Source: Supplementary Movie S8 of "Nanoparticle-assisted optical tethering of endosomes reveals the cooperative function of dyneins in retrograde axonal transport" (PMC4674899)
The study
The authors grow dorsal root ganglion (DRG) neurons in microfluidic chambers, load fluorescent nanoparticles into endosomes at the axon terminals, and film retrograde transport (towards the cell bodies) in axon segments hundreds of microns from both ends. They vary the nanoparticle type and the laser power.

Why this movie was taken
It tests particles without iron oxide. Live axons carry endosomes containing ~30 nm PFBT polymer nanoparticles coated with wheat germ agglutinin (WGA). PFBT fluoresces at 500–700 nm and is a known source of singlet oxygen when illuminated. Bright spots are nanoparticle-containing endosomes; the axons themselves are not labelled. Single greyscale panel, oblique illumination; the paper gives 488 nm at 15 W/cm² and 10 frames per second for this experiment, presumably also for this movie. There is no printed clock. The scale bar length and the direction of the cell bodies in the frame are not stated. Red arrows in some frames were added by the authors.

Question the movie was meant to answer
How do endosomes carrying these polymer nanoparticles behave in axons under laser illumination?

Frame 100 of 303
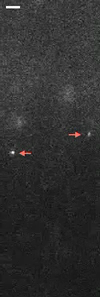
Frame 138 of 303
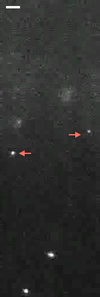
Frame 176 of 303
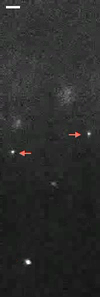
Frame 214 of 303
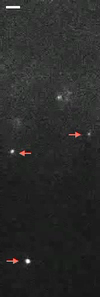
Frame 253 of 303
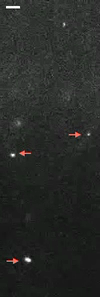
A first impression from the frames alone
Held endosomes slip back repeatedly to about the same rear point and recover to about the same front limit. Seen: the left endosome's backward excursions (sampled near 78, 121, 182 and 216) all end about 0.2 bar behind its front position. The lower one's (near 199, 225 and 259) end about 0.3 bar behind its own limit, at intervals of very roughly 3 s. The left one drops between frames 214 and 216, whereas returns usually take longer. The notes report the fast slip and slow return, but not that the rear point is also reproducible. Inference: a motor that simply lets go should fall back by variable amounts. A fixed rear point suggests an elastic link with a rest length, for example cargo attached to membrane, cytoskeleton or a damaged motor, that working motors stretch until they release. Light could therefore create a tether while leaving other motors on the cargo working. A two-position switch between attachment sites is also possible.

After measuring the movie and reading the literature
Light-stalled axon endosomes snap back and climb again
Two nerve-fibre cargoes stalled under laser light repeatedly snapped backwards and climbed forward again as if on an elastic leash, which is the source paper's main result, and a repeatable turn-back point was found in only one of the two.

Two endosomes carrying light-sensitive polymer particles stop in their axons and then rock back and forth. The first reader proposed that each slips back to the same rear point and that this betrays an elastic tether. The rear-point claim mostly fails: of five jumping endosomes tested, two here and one in each of three other movies, only one had rear points tighter than chance.

The rocking itself is real. The left endosome made 15 backward slips averaging 2.4 px (0.17 of the bar), and the lower one made 9. The return took longer than the slip in 14 of 15 and 7 of 9. The spots do not move together, so stage drift is not the cause.

On the left endosome, rear points scatter by 0.4-0.6 px, less than chance pairing of slips and fronts gives, and slips starting further forward are larger. A spring with a rest length predicts this. The lower endosome does not show it. Its slips range from 1.0 to 5.6 px and its front creeps forward by about 3 px. Dropping the events after a focus loss near frame 281 leaves 7 slips whose rear points still scatter by 1.9 px. The frames the first reader sampled fell near the rear of its larger excursions. Slips come about every 1.4 s at the stated frame rate, not every 3 s.

The same slip and slow climb appear in Movies S3, S5 and S6, but not on a nearly still spot in S6, and not by eye as a sustained pattern in S1 or the silica-coated control S7.

The explanation is the source paper's own. It describes endosomes held by an elastic tether made under laser light, models a spring with rest location q0, reports the effect for these very polymer particles citing this movie, and suggests that an irreversibly bound motor may be the tether. Figure 6b plots polymer-particle jumps, and Figure 3c shows scattered rears. The authors explain the scatter: recoil is often cut short when dyneins rebind, so q0 is not precisely known.

The cause and the mechanism are untested in this movie. Recoil is too coarsely sampled to fit, so a dynein-kinesin tug-of-war cannot be excluded from it alone; the paper's faster imaging, with recoils up to 100 µm/s, argues against that. I accept the tether as inferred and reject a fixed rear point as a general rule. What remains beyond the paper is a small statistic on one endosome that its model already predicts.

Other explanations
Dynein/kinesin tug-of-war without a tether, likely 7%: it gives reversals, and slips of 2-3 frames at 10 fps do not exclude motor speeds. Against it: confinement to one site and, in the paper, recoils up to 100 µm/s, too fast for motors.
Two-position switch between attachment sites, likely 2%: the left rear distribution alone is compatible; the sizes are continuous and the lower site creeps.
Drift, focus or compression artefact, likely 1%: spots do not move together; the lower endosome's scatter remains when frames after the focus loss are dropped.
Plain release with random fall-back: rejected for 1 of 5 endosomes (left, p=0.001-0.007), not rejected for the lower one or for S3, S5, S6. Failure to reject does not favour it, since incomplete recoil of a tethered cargo gives the same scatter.

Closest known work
PMC4674899 (source paper, opened): same particles, movie, jumps and elastic-tether explanation. Left as new: only a rear-point statistic on one endosome. PMC3069964 (opened at passages; nearest other paper opened): spring-like melanosome-microtubule link about tenfold softer than motors in vitro, but measured perpendicular to the track and without light-induced stalling. PMC3431353 (abstract only): tug-of-war model with soft cargo linkers (about 0.01 pN/nm); theory. PMC10662051 (abstract only): dynein/kinesin vesicle reversals in a purified system. The source paper mentions earlier rare jumps in melanosomes and QD-EGF and QD-NGF endosomes, which I did not open.

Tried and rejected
Shared drift (step correlations). Focus and brightness (left on bright frames only; lower before frame 281). Fixed rear as a general rule (shuffle test, 1 of 5). Regular timing near 3 s (interval CV 0.38-0.51). Recoil shape not fitted: too few, partly duplicated frames. The event detector finds the visible jumps in S3, S5 and S6 and none on the nearly still spot in S6. S3, S5 and S6 were decoded at every second frame, so their slip speeds were not measured. Slips were not counted by tracking in S1 and S7.

